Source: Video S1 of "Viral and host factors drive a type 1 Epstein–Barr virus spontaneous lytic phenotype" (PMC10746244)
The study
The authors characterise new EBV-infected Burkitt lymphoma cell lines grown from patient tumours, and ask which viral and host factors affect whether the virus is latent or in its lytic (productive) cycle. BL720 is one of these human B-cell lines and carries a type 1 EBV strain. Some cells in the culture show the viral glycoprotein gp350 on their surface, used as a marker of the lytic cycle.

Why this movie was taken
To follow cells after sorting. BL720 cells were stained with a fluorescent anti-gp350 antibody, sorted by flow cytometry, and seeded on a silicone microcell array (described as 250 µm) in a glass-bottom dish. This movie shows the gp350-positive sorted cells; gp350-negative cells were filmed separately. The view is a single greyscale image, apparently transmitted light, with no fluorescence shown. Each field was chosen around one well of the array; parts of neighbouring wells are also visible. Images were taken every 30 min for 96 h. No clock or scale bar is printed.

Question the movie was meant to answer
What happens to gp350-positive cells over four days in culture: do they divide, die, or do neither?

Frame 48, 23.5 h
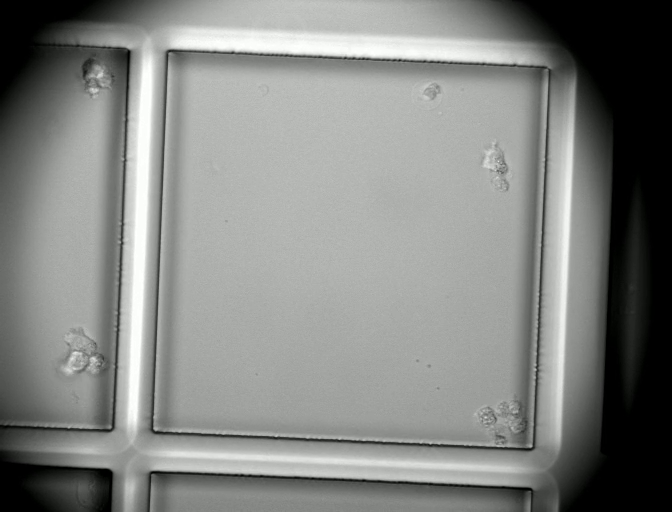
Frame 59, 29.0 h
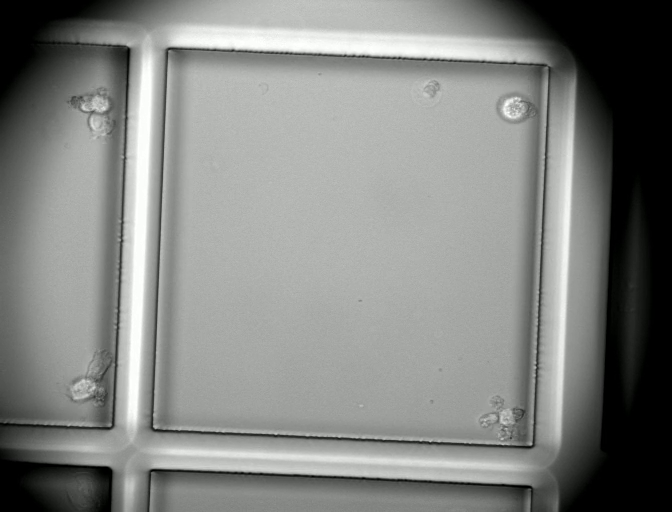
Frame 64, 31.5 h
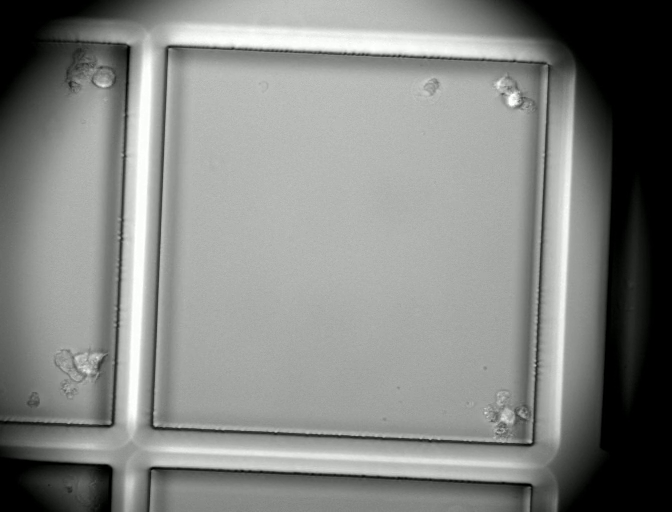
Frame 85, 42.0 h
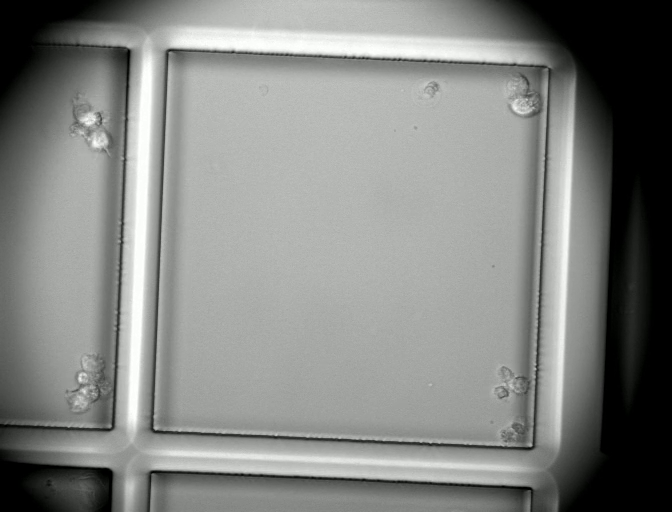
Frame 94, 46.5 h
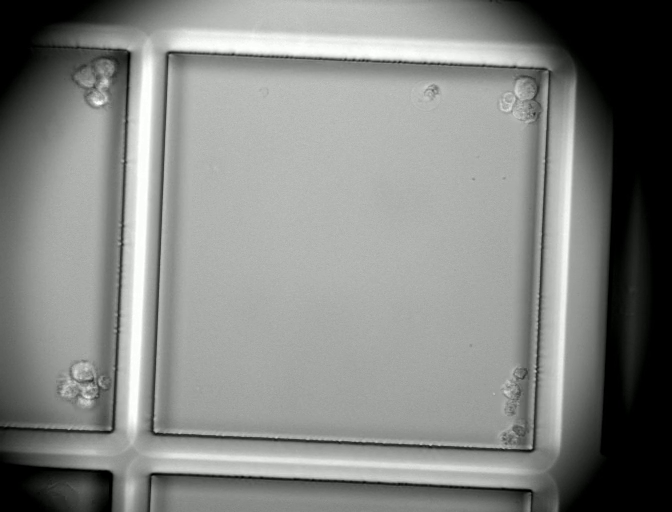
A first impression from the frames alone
A corpse stays attached to a living cell through crawling, mitotic rounding and division. Seen: a pale two-lobed body trails the cell from about 20-23.5 h, stays at its edge during rounding at 28-29 h, and remains with the two daughters until at least 42.5 h. Established: many adherent contacts weaken during mitotic rounding, so an attachment that survives it is notable. Inference: besides LFA-1/ICAM-1, gp350 left on a corpse could bind CD21 on the live cell, or bound antibody could bridge them, keeping virus-bearing remnants against a possible host. Clustering in the gp350-negative field weakens a gp350-only explanation.

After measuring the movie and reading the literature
Dividing lymphoma cells keep hold of dead neighbours
A crawling Burkitt lymphoma cell met a neighbour that had already died, towed the remains across its well and divided with them still attached; one other division in another movie looks the same, but what holds the two together was not tested.

No test of mechanism is possible here: these movies have no death dye, adhesion stain or blocking control. What can be settled is whether the body is a corpse, whether it stays attached, and whether this recurs.

The observation holds. One cell in the right half of the central well becomes two-lobed in the first hour, turns pale and granular by about 2 h and then lies still. A different, living cell crosses the well and reaches it at 5 h, wanders over it for some 17 h, and at about 23 h leaves with it for the top right corner, where nothing but the pair arrives and the old site is empty. The remains touch the cell as it rounds at 28-29 h and splits by 30 h. Both daughters keep them until they too swell and die at about 50-53 h. Segmentation gives one object in 68 of 68 frames and separates corpse from cell where a gap is visible. A stricter threshold splits the group in four frames, the box clips it near the corner, and the body is mostly hidden in frames 30-40.

It recurs, with exceptions. In S2 a cell with a visible metaphase plate has two pale bodies at its edge, and at least one stays with the daughters; that makes 2 divisions in all. One of those S2 bodies had shifted by itself earlier, so passive drift plays some part. Live cells clearly remove settled corpses in S2, S4 and S5. Towing is probable in the gp350-negative S6 and unclear in S3, because the towed bodies there are not proven dead. Corpses are also let go: twice in S4 before the final pick-up, once in S3, once in S6.

The simplest reading is common B-cell stickiness. Living cells in all fields also cling together, BL720 is an LMP1-high latency III line, such lines clump through LFA-1 and ICAM-1, and other cell types strengthen cell-cell adhesion in mitosis. I give this 60%, generic corpse tethering 22% and a gp350-CD21 bridge 8%; the S6 field argues against the last but is one weak control.

The source paper uses the movies only to score division and death (Fig 4B). Dragging of corpses is known in astrocytes, which then engulf them. What is left as new is a lymphoma cell taking a dead neighbour through division: a new case of a known kind, of modest interest.

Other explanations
1) Generic corpse tethering (phosphatidylserine receptors or sticky debris), about 22%. For: settled dead bodies are picked up after contact, and I see no engulfment. Against: live-live attachment also lasts, so a corpse-specific ligand is not needed. Untested.
2) gp350 on the body binding CD21 on the live cell as main cause, about 8%. For: the binding is established. Against: probable towing in the gp350-negative field at 12-13 h, when sorted negatives are under 10% gp350-positive (Fig 4A, day 1). That control is weak: one field, one towed body followed closely, its death not proven and its own gp350 unknown. Not excluded.
3) Bridging by the sorting antibody, about 2%. Against: same S6 result. For: positive cells were stained. Untested.
4) Body is a fragment of the live cell, about 2%. Against: it is seen as a separate cell 3-4 h before contact. Residual doubt: hidden in frames 30-40.
5) Passive drift or confinement, about 6%. For: in S2 one of the two bodies shifts by itself at frames 19-23, before the live cell arrives. Against: in the main movie the body trails and turns with the cell (frames 46-58), while the upper-centre corpse stays put from about 8 to 96 h.

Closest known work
Nearest opened: PMC3312890, astrocytes in time-lapse adhere to corpses, drag them in and engulf them. Same: live cells gather dead ones. Different: cell type, engulfment, no division with the corpse.
PMC10104879 (opened): mitotic cells strengthen cell-cell adhesion while matrix adhesion weakens. Same principle; living HeLa, MDCK and MCF7 partners.
PMC5705804 (opened): clumping of EBV-transformed B cells by LMP1/NF-kB and LFA-1/ICAM-1. No dead partner, no mitosis.
PMC10746244 (source, passages): same movies, scored for division and death only.
PMC4669715 and PMC3189918 (abstract openings only): receptors tethering apoptotic cells; gp350 directing exosomes to CD21+ B cells.
Left as new: a lymphoma B cell carrying a dead neighbour through division (2 divisions). Ten title-and-abstract searches of open papers found no such report; this is a limited search.

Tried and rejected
Median-background segmentation failed near the wall and was replaced by detrended texture. Fragment-of-self rejected by the origin sequence. Duplicate frames and large drift excluded. A gp350-only cause is weakened, not excluded, by S6. Not pursued: whether a corpse harms its carrier; daughters in the main movie die at 50-53 h, while clusters in S2 and S5 appear to grow (by eye), so one case proves nothing. Not done: a count of all contacts and releases, or a live-live versus live-dead comparison of contact times; both would be needed to claim any preference for corpses. In S6 a pale body stays near a cluster at frames 76-124 without clear attachment, which counts neither way.

